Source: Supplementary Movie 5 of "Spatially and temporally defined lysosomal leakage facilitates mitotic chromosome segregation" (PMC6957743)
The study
The authors study lysosomes and the lysosomal protease cathepsin B (CTSB) in dividing mammalian cells, in culture and in mouse tissues, and test what blocking or removing CTSB does to mitosis.

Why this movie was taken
It is part of the experiments in which CTSB is depleted with siRNA. The cells are human U2OS osteosarcoma cells expressing H2B-GFP, a histone label that shows the chromatin (grey here). They were transfected 72 h before filming. There are three panels side by side, each following a different cell: left (a), control siRNA; middle (b) and right (c), CTSB siRNA. The panels are labelled CTSB#1, whereas the movie description says siRNA#2, so which CTSB siRNA was used is unsure. Spinning-disc confocal; each frame is a maximum projection of eleven planes 1 µm apart, one frame every 2 min. The printed clock (hours:minutes) runs from 00:00 to 00:50. A scale bar is drawn; its length is not stated.

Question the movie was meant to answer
How does the chromatin behave through mitosis in cells treated with CTSB siRNA, compared with a control cell?

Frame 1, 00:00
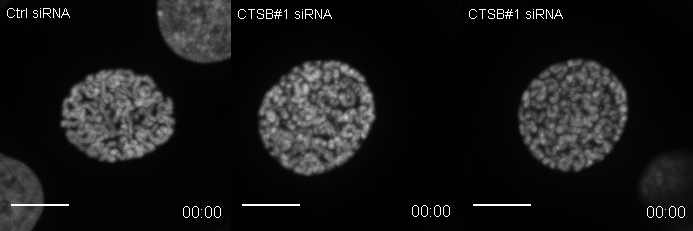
All three U2OS cells are in prophase, compacting their replicated DNA so that it can be moved without tangling. H2B-GFP, built into nucleosomes, shows this as thick, separate threads filling each nucleus, whereas the interphase neighbours have diffuse, finely grained chromatin. In mitosis, condensins fold each chromosome while cohesin holds its sister chromatids together. The nuclear envelope then breaks down, spindle microtubules capture the kinetochores, and the checkpoint delays anaphase until every kinetochore is attached. Separase then cuts the remaining cohesin and the sisters part.

The envelope, spindle and lysosomes are unlabelled. In the two cells given CTSB siRNA, threads line a smooth, rounded boundary, most clearly along the nuclear rim in the close-up, so the envelope is probably still intact. The control nucleus is more scalloped, with threads more distinct, so it may be slightly further along; the clocks need not start at exactly the same stage.

The experiment asks whether chromosomes still congress, separate and decondense properly when cathepsin B, normally confined to lysosomes, is depleted. One possibility is that a little protease leaks out in mitosis and cuts a chromatin protein. So far, depletion has not prevented these two cells from entering mitosis or condensing their chromosomes, and no segregation defect can be judged yet.

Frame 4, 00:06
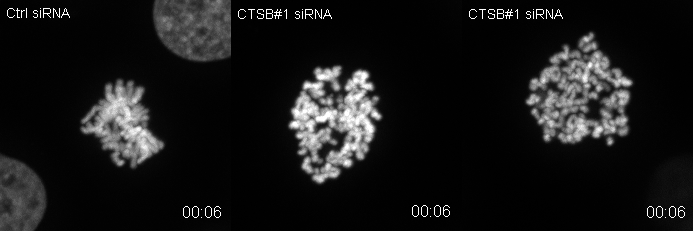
All three cells have moved from prophase into prometaphase, and the spindle is now probably gathering their chromosomes. The control leads, as suspected: its rounded nuclear outline is already breaking up by 00:02, and by 00:06 its chromosomes form a compact cluster with long arms splayed outward. That is the arrangement expected when microtubules hold kinetochores near the middle while chromokinesins push the arms away.

The CTSB-depleted cells keep a rounded outline until about 00:04, then lose it by 00:06 as chromosomes protrude irregularly, so their envelopes probably broke down two to four minutes later than the control's. With staggered starts, their looser, gap-filled arrangement is not evidence of failed congression.

Depletion therefore has not blocked this step here. Their chromosomes do look shorter and knobblier than the control's at its own comparable stage, 00:02. They may have condensed further before envelope breakdown, but cell-to-cell variation or projection could also explain this.

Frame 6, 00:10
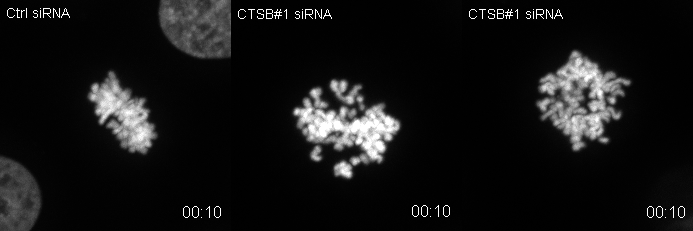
All three cells are now in congression, with spindle forces gathering chromosomes toward the equator. The control gets furthest: its splayed cluster narrows by 00:08 and is a nearly complete metaphase plate, seen close to edge-on, by 00:10.

In the middle CTSB-depleted cell, most chromosomes draw into a band between 00:08 and 00:10, leaving several on both sides, probably near the spindle poles. In other human cells, such chromosomes are often carried poleward by dynein, then moved to the equator by CENP-E. At a similar time after envelope breakdown (control, 00:06), the control was more compact, but stragglers are common in prometaphase, so this is not yet a defect.

The right cell's chromosomes form a ring by 00:08, with arms pointing outward, probably around a spindle viewed nearly end-on; this orientation would hide unaligned chromosomes. Its arms now look longer, so the knobbly shape I noted earlier was at least partly transient or orientation-dependent here, though it persists in the middle cell.

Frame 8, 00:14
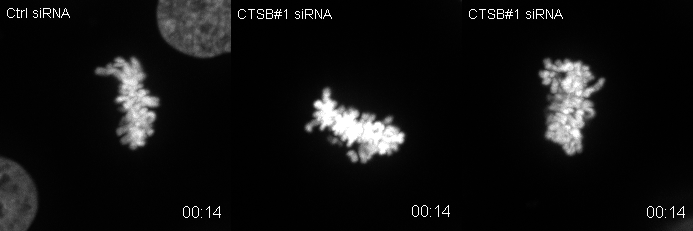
The two CTSB-depleted cells largely finish congression over these four minutes, while the control holds its plate, so the spindle can gather chromosomes despite the depletion. In the middle cell, most chromosomes off the band at 00:10 have joined it by 00:12. By 00:14 the last elongated straggler is gone from one side and the small cluster on the other abuts the plate, as expected if kinetochore capture and CENP-E-type transport are working.

The right cell's ring turns into a band, probably because the spindle tips toward the side-on view. This supports the end-on reading and reveals no chromosome clearly stranded at a pole, only arms jutting out. Plates in the other two cells also swivel, probably through cortical dynein pulling on astral microtubules.

Counted from apparent envelope breakdown, all three take roughly 8 to 10 minutes to form a plate, so the depleted cells' lag mostly reflects their later start. No sisters have parted; the checkpoint is probably still awaiting final attachments.

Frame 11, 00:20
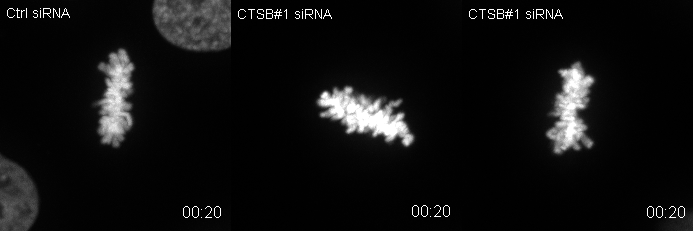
All three cells are now in metaphase, using balanced pulls from opposite poles to hold and tighten their plates. In the middle CTSB-depleted cell, the last cluster beside the plate joins it by 00:16, and afterwards only arms and single chromosome ends jut out, from changing places. The right cell's broad band narrows to a waisted plate by 00:18, through final alignment, further spindle tilting or both. The control draws in its jutting arm and stays compact.

This suggests that most chromosomes in the depleted cells have become bioriented, with sister kinetochores attached to opposite poles; in other human cells, Kif18A then damps their oscillations. H2B-GFP cannot show attachments directly, and the middle plate's saturated signal could hide small gaps.

The middle cell's arms look slenderer by 00:20, which weakens my earlier reading of persistent knobbliness there. No sisters have visibly parted, including in the control after about ten minutes with a plate, so the depleted cells show no delay. Anaphase, when cohesin must be cut, remains the untested step.

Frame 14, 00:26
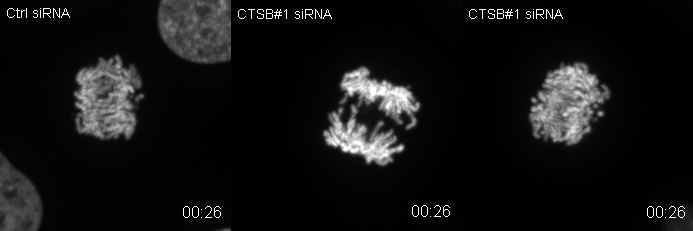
All three cells enter anaphase between 00:24 and 00:26, probably because the checkpoint was satisfied, letting APC/C destroy securin and cyclin B and free separase to cut cohesin. Plates only swivel and flex until 00:24. Then threads, now slimmer and probably single chromatids, spread apart as sister groups are drawn poleward.

The middle CTSB-depleted cell is furthest along, with two separate groups. Their arms trail inward, as expected when kinetochores lead and arms drag. On one side, opposing arms nearly meet; they may simply be long arms separating last, or sisters still linked by residual cohesin or tangled DNA. The control and the right cell have only widened their chromosome masses, the latter seen more obliquely, with a few small dots at its edge that could be arm ends or fragments.

Envelope breakdown to anaphase took about 20 minutes in the depleted cells and slightly longer in the control, so these cells show no checkpoint delay. Sister separation has started despite depletion; its completion is unresolved.

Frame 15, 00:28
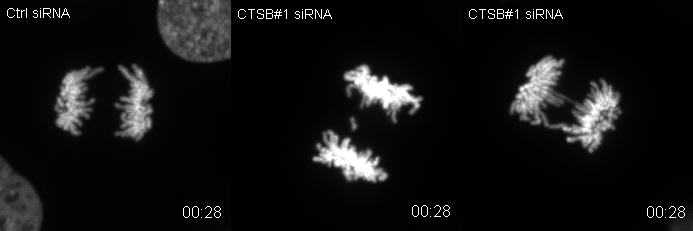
All three cells pull their sister chromatids apart within two minutes, probably as kinetochore microtubules shorten and the spindle elongates, but only the control does so cleanly. Its two groups face each other with trailing arms and an empty gap.

In the right CTSB-depleted cell, two chromatin links still span the gap: a thin, straight strand, apparently under tension, and a thicker, jointed thread. The straight strand suggests sister DNA still joined by catenation, residual cohesin or a fused chromosome; the thicker thread could instead be two long arms meeting end to end or overlapping in projection. The dots at this cell's edge at 00:26 are no longer separate, so they were probably arm ends.

In the middle cell, the nearly meeting arms have parted, leaving a piece of chromatin free between the groups. It carries very roughly 1.5% of one daughter set's H2B-GFP signal, enough for a small whole chromatid as well as for an acentric fragment.

Depletion therefore permits bulk separation, but these cells may fail to resolve it fully. U2OS cells make such errors spontaneously, so two examples cannot establish the cause.

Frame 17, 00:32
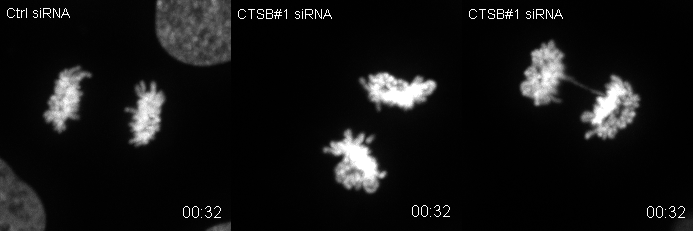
All three cells complete most of their poleward movement by 00:30, then gather each sister set into a shorter mass that is denser in projection as they move toward late anaphase or telophase. Whether chromatids truly compact further now is disputed: live imaging of rat kidney cells suggested that they do, but electron microscopy of human RPE1 cells found their volume rising in late anaphase [PMC11346515]. The control draws in its trailing arms and keeps its gap clear. In both CTSB-depleted cells, some masses curve around a hollow, as chromosomes often do around a spindle pole.

In the right cell, the thick, jointed thread is gone by 00:30, so it was probably long arms meeting or overlapping. The thin strand survives further separation and stays straight, supporting a true chromatin bridge, though its cause remains unknown. Its sets stand over 90% as far apart as the control's, so the bridge does not visibly hold them back.

In the middle cell, the small piece moves toward one daughter set and lies just beside its arms by 00:32, leaving a narrow gap. That fits a lagging chromatid pulled by microtubules or a fragment on an unseen tether; whether it joins that nucleus or forms a micronucleus is still open.

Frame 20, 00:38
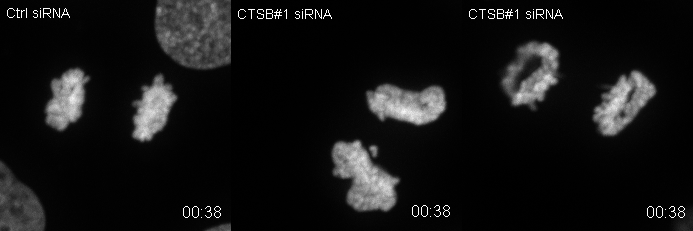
All three cells enter telophase, merging their chromosomes into daughter nuclei as Cdk1 targets are dephosphorylated. In other human cells, Ki-67 then helps chromosomes cluster and BAF holds their surface together while the envelope reforms. The middle CTSB-depleted cell leads: its arms disappear into smooth, lobed masses that swell and dim by 00:38, as expected when decondensing chromatin spreads H2B-GFP. The control draws in its arms but stays knobbly, so depletion has not blocked this step.

In the middle cell, the small chromatin piece stays just outside one daughter mass, carrying about 2% of a daughter's signal, roughly one average chromatid's worth. If it gains its own envelope, it will become a micronucleus.

In the right cell, both sets open into rings, and the bridge bows slightly at 00:36, then is no longer visible at 00:38, leaving faint stubs. In the same two minutes one daughter blurs along one side and loses about a fifth of its signal while its sister does not, so it has probably moved partly out of the imaged planes and may have taken the bridge with it. The bridge could also have thinned or broken, but its disappearance does not show this; in other cultured cells, few bridges break during anaphase and most persist [PMC4718638].

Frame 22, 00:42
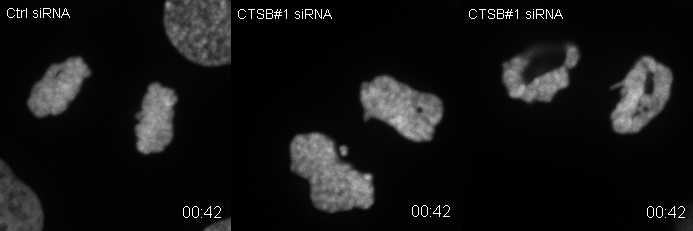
All three cells are converting their daughter chromosome masses into interphase-like nuclei, probably as phosphatases reverse mitotic phosphorylation and import through the new envelopes swells them. The control draws in most remaining arms and becomes smoother and dimmer, but it swells less: its nuclei gain about a fifth in projected area between 00:38 and 00:42, against about two fifths for the middle CTSB-depleted cell's lobed nuclei. Each nucleus keeps roughly the same total H2B-GFP while it dims, which points to spreading chromatin rather than bleaching.

In the middle cell, the small chromatin piece rounds up but stays separate, keeping pace with the moving daughter nucleus. A micronucleus is now likely, though its envelope is unlabelled.

In the right cell, both daughters remain ring-like, and the dim side of one ring still lies outside the imaged planes. A thin spike on the other daughter points toward its sister at 00:40, then is shorter and tilted by 00:42. It may be the visible end of a bridge that runs out of the imaged depth, or the remnant of a broken one; the dark gap cannot decide.

Depletion therefore permits nuclear rebuilding, while traces of incomplete segregation remain.

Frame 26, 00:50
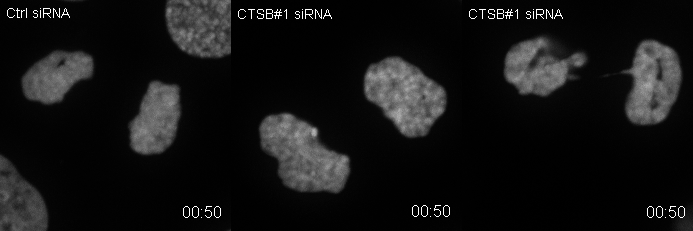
All three cells continue rebuilding interphase-like nuclei, probably as nuclear import and chromatin decondensation smooth and enlarge them, although growth slows after 00:46. The control's daughters lose their remaining knobs and leave no chromatin outside.

In the right CTSB-depleted cell, the spike more than doubles in length toward the sister, and by 00:50 a fine thread points at a stub on that sister. The stub appears as the sister's blurred side comes back into view and its signal partly recovers. The bridge therefore probably persisted, partly outside the imaged planes or too thin to detect. A broken strand straightened by the midbody or cytoskeleton remains possible, since a gap stays dark.

In the middle cell, the small piece meets its daughter nucleus by 00:46 and overlaps its edge by 00:48. It was already brighter than the nucleus while still separate, so its chromatin is probably more compact, as expected with poor import: in HeLa cells, chromatin lagging in the spindle midzone fails to recruit pores and importin β [PMC5814256]. Projection cannot distinguish fusion from overlap.

Both depleted cells thus rebuild nuclei on a control-like timetable but missegregate some chromatin. This fits the reported role of cathepsin B released from lysosomes in accurate segregation [PMC8909281], but two cells cannot prove it.

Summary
Each U2OS cell condenses its chromosomes so that a spindle can move sister chromatids apart and two nuclei can be rebuilt around them. H2B-GFP shows all three cells in prophase at 00:00. The nuclear outline is lost from about 00:02 in the control and by 00:06 in both CTSB-siRNA cells, and plates form by about 00:10 to 00:14. After checkpoint release, separase probably cuts cohesin, and sisters part between 00:24 and 00:28.

The control's sets separate across a clear gap. In the middle cell, a chromatin piece with about 2% of a daughter's signal is left between the sets at 00:28, follows one daughter and overlaps its nucleus from 00:48. In the right cell, a thin straight strand spans the gap from 00:28 to 00:36. It drops from view at 00:38, just as one daughter moves partly out of the imaged planes; a spike on the other daughter then lengthens toward a stub seen on its sister at 00:50. From about 00:32, chromatin masses gather, then swell and smooth into interphase-like nuclei. Spindle, envelope and lysosomes are unlabelled, so those steps are inferred.

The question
The movie answers partly. In both CTSB-siRNA cells, chromatin condenses (00:00), aligns (00:14 to 00:20), separates (00:26 to 00:28) and decondenses (00:38 to 00:50) on a timetable close to the control's. The difference is incomplete segregation: a separate chromatin piece in the middle cell (00:28 to 00:44, touching a nucleus by 00:46) and a probable chromatin bridge in the right cell (00:28 to 00:36, with a spike or thread until 00:50). The control shows neither. The same study's film of a cell given the cathepsin B inhibitor Ca-074-Me (Supplementary Movie 4) shows a similar straight strand and loose pieces in anaphase, which supports a link to lost cathepsin B activity; other work reports that cathepsin B leaking from prometaphase lysosomes promotes accurate segregation [PMC8909281]. Cause remains unproven here, because there is one control and two treated cells, U2OS cells make such errors spontaneously, knockdown is not shown and the siRNA's identity is uncertain. Counts from many cells and rescue with siRNA-resistant CTSB are needed.

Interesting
First, the right cell's daughters curve into rings from about 00:30 and still have hollows at 00:50. Depletion is not needed for such rings: a DMSO-treated daughter in Supplementary Movie 2 also forms one, with tubulin in its hole, and a control daughter here has small holes. Chromosomes probably stay wrapped around spindle-pole microtubules that are cleared late. Whether depletion makes rings larger or longer-lived is open; imaging tubulin and lamin together, and scoring many cells, would test this.

Second, the bridge does not visibly slow separation, and a thread and stub remain at 00:50. It could be catenated DNA, residual cohesin or a fused chromosome. I am fairly confident of a bridge at 00:28 to 00:36, less so of its continuity afterwards, because part of the cell left the imaged planes at 00:38; in other cultured cells most bridges persist through mitosis [PMC4718638]. A deeper stack with PICH, centromere and telomere labels, and an abscission marker, would help.

Third, the middle cell's piece is brighter than its daughter nucleus even while separate at 00:42 to 00:44, so the difference does not come from overlap. A poorly importing micronucleus may decondense slowly; in HeLa cells, lagging midzone chromatin fails to recruit pores [PMC5814256]. Its signal, near that of one average chromatid, leaves both a whole chromatid and a fragment possible. Single-plane imaging with an import reporter, lamin B1 and a centromere marker would test both ideas.

